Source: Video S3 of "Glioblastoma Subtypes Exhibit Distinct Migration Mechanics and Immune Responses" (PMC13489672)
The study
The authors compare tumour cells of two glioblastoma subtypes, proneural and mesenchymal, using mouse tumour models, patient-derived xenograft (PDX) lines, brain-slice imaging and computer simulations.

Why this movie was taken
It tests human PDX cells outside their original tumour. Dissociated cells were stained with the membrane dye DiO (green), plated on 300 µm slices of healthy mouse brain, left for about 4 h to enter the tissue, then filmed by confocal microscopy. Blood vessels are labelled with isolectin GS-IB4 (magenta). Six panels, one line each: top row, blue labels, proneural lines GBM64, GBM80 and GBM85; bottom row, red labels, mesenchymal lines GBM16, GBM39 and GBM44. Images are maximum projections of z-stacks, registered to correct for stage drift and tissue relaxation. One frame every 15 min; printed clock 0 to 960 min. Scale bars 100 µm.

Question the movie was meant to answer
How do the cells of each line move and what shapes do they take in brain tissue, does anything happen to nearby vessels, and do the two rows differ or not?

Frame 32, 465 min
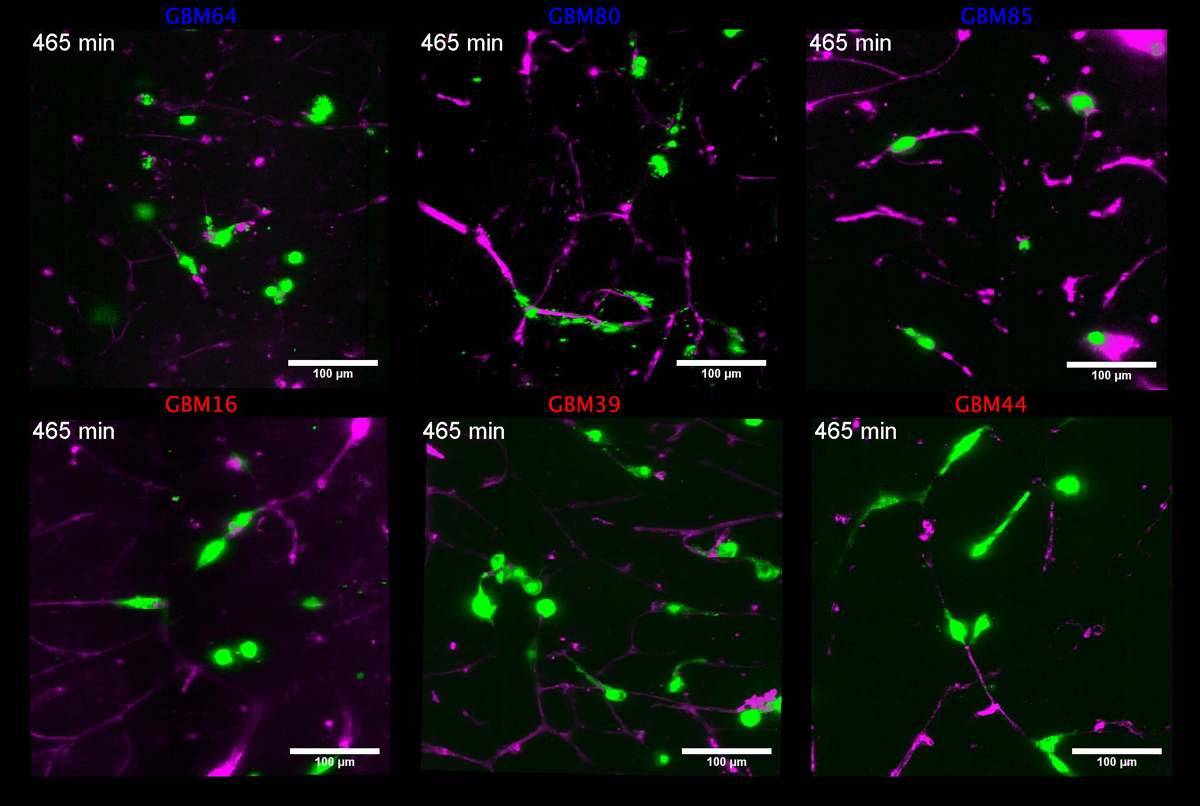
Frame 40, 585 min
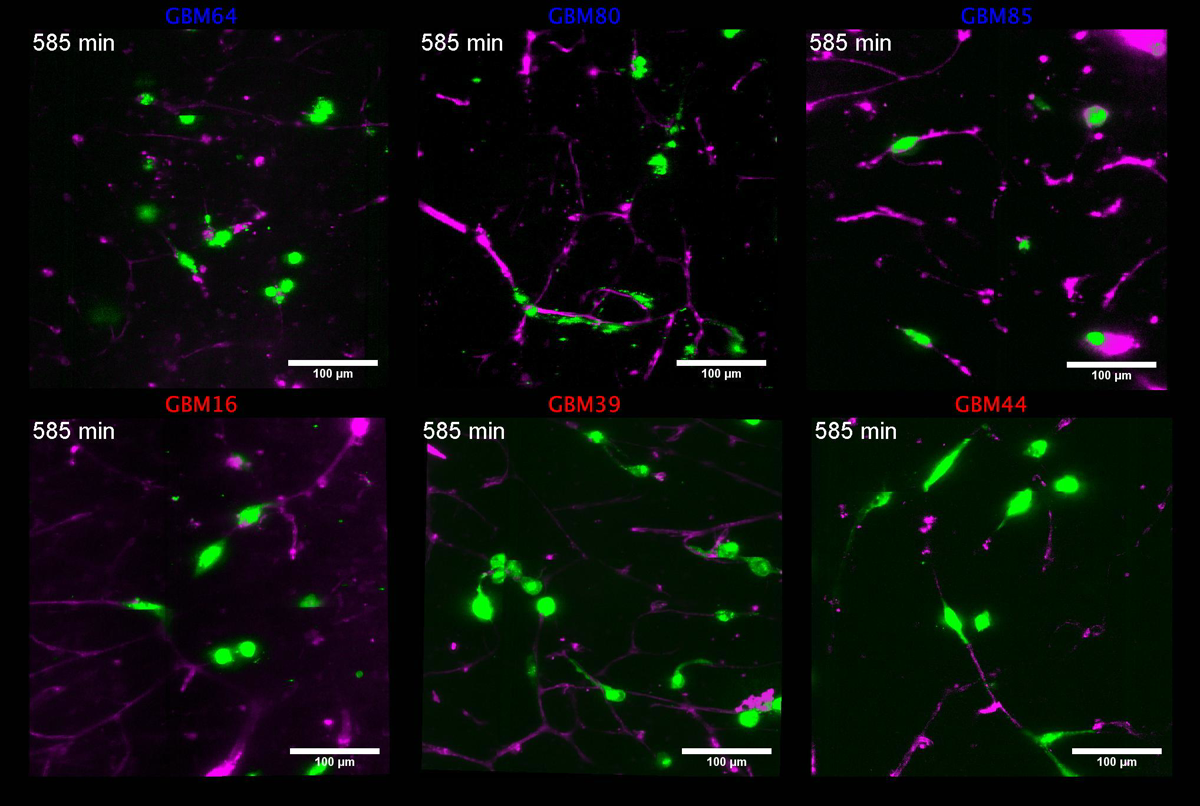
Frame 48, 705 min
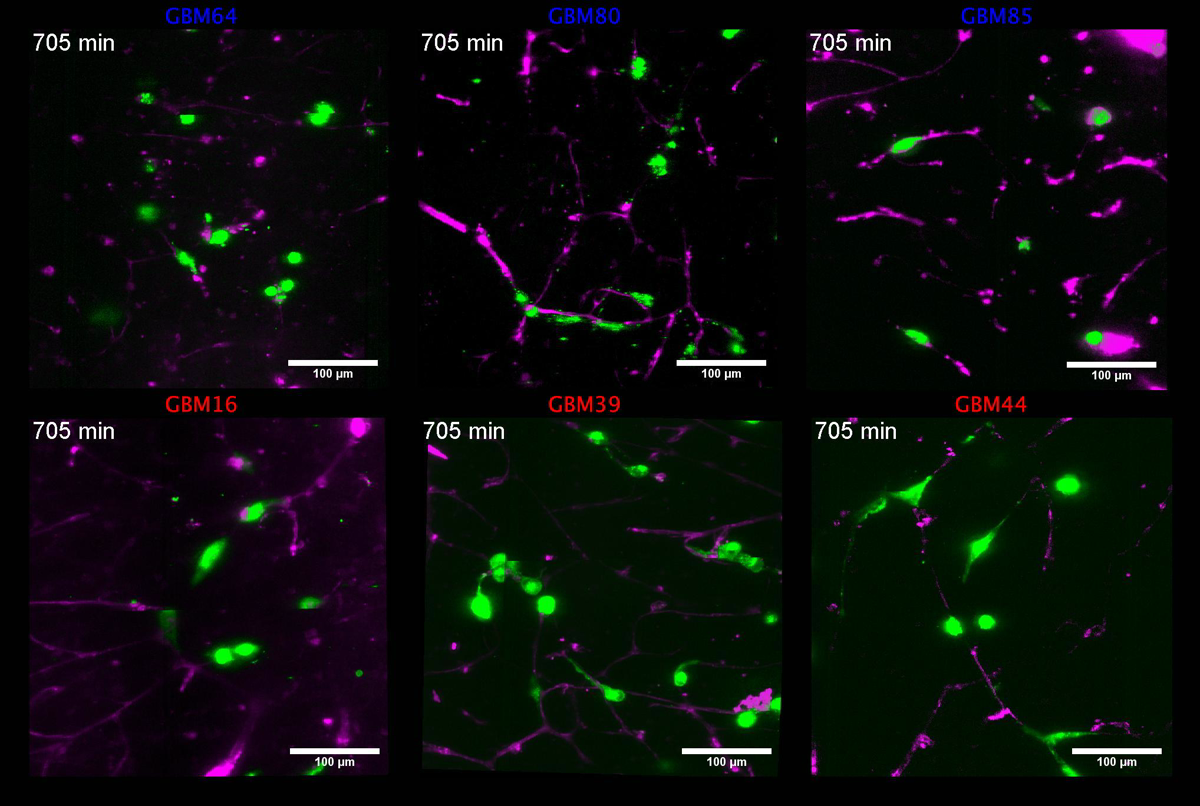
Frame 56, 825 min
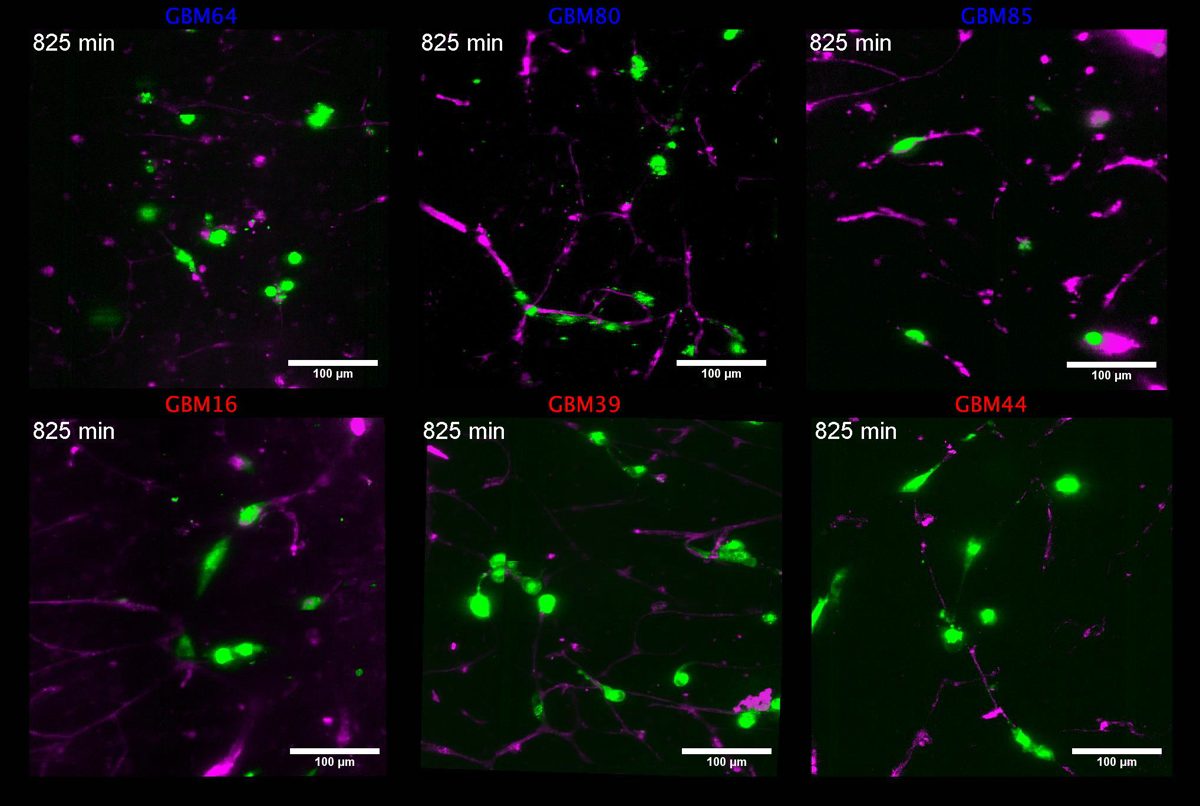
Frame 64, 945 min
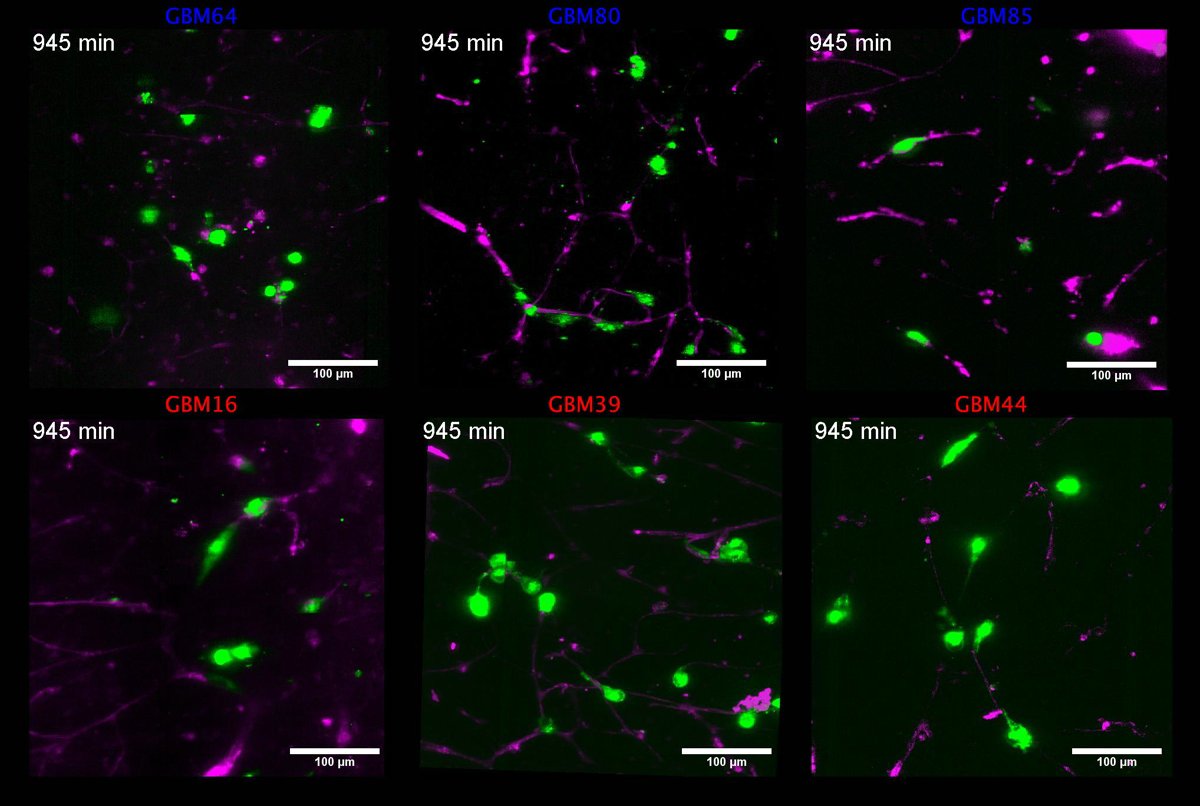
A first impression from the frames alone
A vessel segment is compacted while a tumour cell sits beside it and spreads again after the cell leaves. Seen: the segment is an extended row of isolectin fragments early on, then shrinks to one or two small clumps while the dim cell occupies the spot (about 405-585 min). It reappears as a longer, roughly horizontal chain from about 795 min, after the cell has gone (about 750 min). Note 8 called this uncovering, but such a dim cell should not hide another channel. Inference: the vessel may have been bunched or pushed out of depth by the cell and then relaxed, a reversible deformation. Recovery runs against the general isolectin fading, so bleaching does not explain it. Different pieces of vessel or a focus change remain possible.

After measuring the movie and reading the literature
Vessel fragment dragged by passing cell springs back
In one case out of 13 where a tumour cell uncovered a piece of brain vessel, the piece appeared about 10 µm further along the cell's path and then moved most of the way back within half an hour, as if dragged and released, which earlier glioma studies have already described.

Depth and attachment cannot be tested, because only projected images exist, and the main claim rests on one event: of 13 sites where a cell uncovered a vessel clump, one moved back by 7 px or more.

A dim GBM44 tumour cell lies beside a fragmented capillary branch, slides past it and leaves. The first reader saw the branch compact, then spread, and suggested reversible deformation. A fragment dragged and released fits better than a segment shortened and re-extended.

The compaction is partly real. One fragment moves down and left as the cell's process extends and fuses with a neighbour by frame 31. Yet the stained area was already shrinking, and a nearby branch almost free of green also collapsed, so part is general fragmentation. The later spreading is weak: the end fragments keep their places, width depends on threshold, and total isolectin rises only briefly.

The clearest event was not described. At frames 51-52 the cell crosses and all magenta vanishes. In GBM16, haze keeps 92% of its value where no green arrives but 12% under quite dim green, while S1 and S2 show no such loss. Channel processing is a possible cause that I found no statement of. A dim cell can therefore hide a vessel here, contrary to the first reader's premise.

Masking is not the whole story. At frame 52, 17 of 30 old pixels are free of green and still empty. At frame 53 a clump appears about 10 px, 11 µm, along the cell's path and, uncovered, moves 7.6 px back in two frames with drift of 0.1 px or less. No cell-free clump among 296 measures in frames 27-64 moved as far, but in a wider set including early frames 3 of 640 did, so chance or a change of depth is not excluded. That the clump is one piece, attached to the cell and moving sideways, is inference.

In GBM16 a vessel stub swings by roughly 90 degrees as a cell passes and stays turned to the end: deformation without recovery.

The source paper reports larger vessel deformation by mesenchymal lines, qualitatively and citing this video; the passages read do not describe return, and its Fig. 5 could not be opened. Earlier slice work on U251 cells already describes pulling at the front and relaxation at the rear at 3.8 ± 0.6 nm/s, near the 4.7 nm/s here, and GBM44 pulling is published. This is, at about 55%, one new example of a known behaviour.

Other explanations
(1) Fragment leaves and re-enters the imaged depth, or different pieces appear, about 20%. For: projection only; bridge is new and dim; end fragments fixed. Against: continuous 527-523-520-519 path. Not excluded.
(2) Masking and unmasking only, about 15%. For: this movie loses magenta under green. GBM16 haze keeps 92% after 5 frames where no green arrives, 40% under green 30-50, 12% under 80-120; cell cores read 0.8-1.3 against ring medians of 31 and 25 at frames 1 and 10. So the first reader's premise that a dim cell should not hide another channel fails. Not seen in S1 and S2, where cores are brighter in magenta than rings. Not uniform: in S3 some overlaps stay white (GBM85). Against: the clump moves while uncovered and old sites are empty while uncovered.
(3) General fragmentation, about 7% as the whole account but a real part of the early loss: the down-left branch shrinks from y 576-644 to 607-642 by frame 11 with almost no green. Gives no rebound.
(4) Registration or codec artefact, about 3% (drift 0.1 px or less).

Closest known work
Nearest: PMC6818150 (opened at passages). U251 cells in mouse slices pull isolectin-labelled vessels at the leading edge (4.2 ± 0.8 nm/s) and the vessel relaxes at the trailing edge (3.8 ± 0.6 nm/s), presumed elastic recovery. Same behaviour and assay type; different line, 20 s sampling, 40x. Left as new: one GBM44 example on an already fragmented vessel piece.
PMC11082118 (opened at passages): PDX lines including GBM44 and GBM39 pull vessels, 22 observations, mean 2.2 nm/s; expects trailing-edge relaxation and says full return was not always observed.
PMC13489672 (source, passages): qualitative vessel deformation by mesenchymal PDX lines.

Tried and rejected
Length re-extension as the main effect: threshold-dependent, ends fixed. Recovery of total signal: small and transient. Pure uncovering: contradicted by motion and empty sites while uncovered. A general recoil after cell passage: 1 of 13 uncovered sites. The claim that no control moves as far: held for 296 measures but not for the wider 640, so withdrawn. First green-masking test with unsmoothed green in GBM44 was unreliable, because magenta appeared retained at green 30-70; I take this to be colour spread by compression, and replaced it with smoothed green on GBM16 haze. Literature searches gave nothing closer than the two earlier glioma-slice papers.

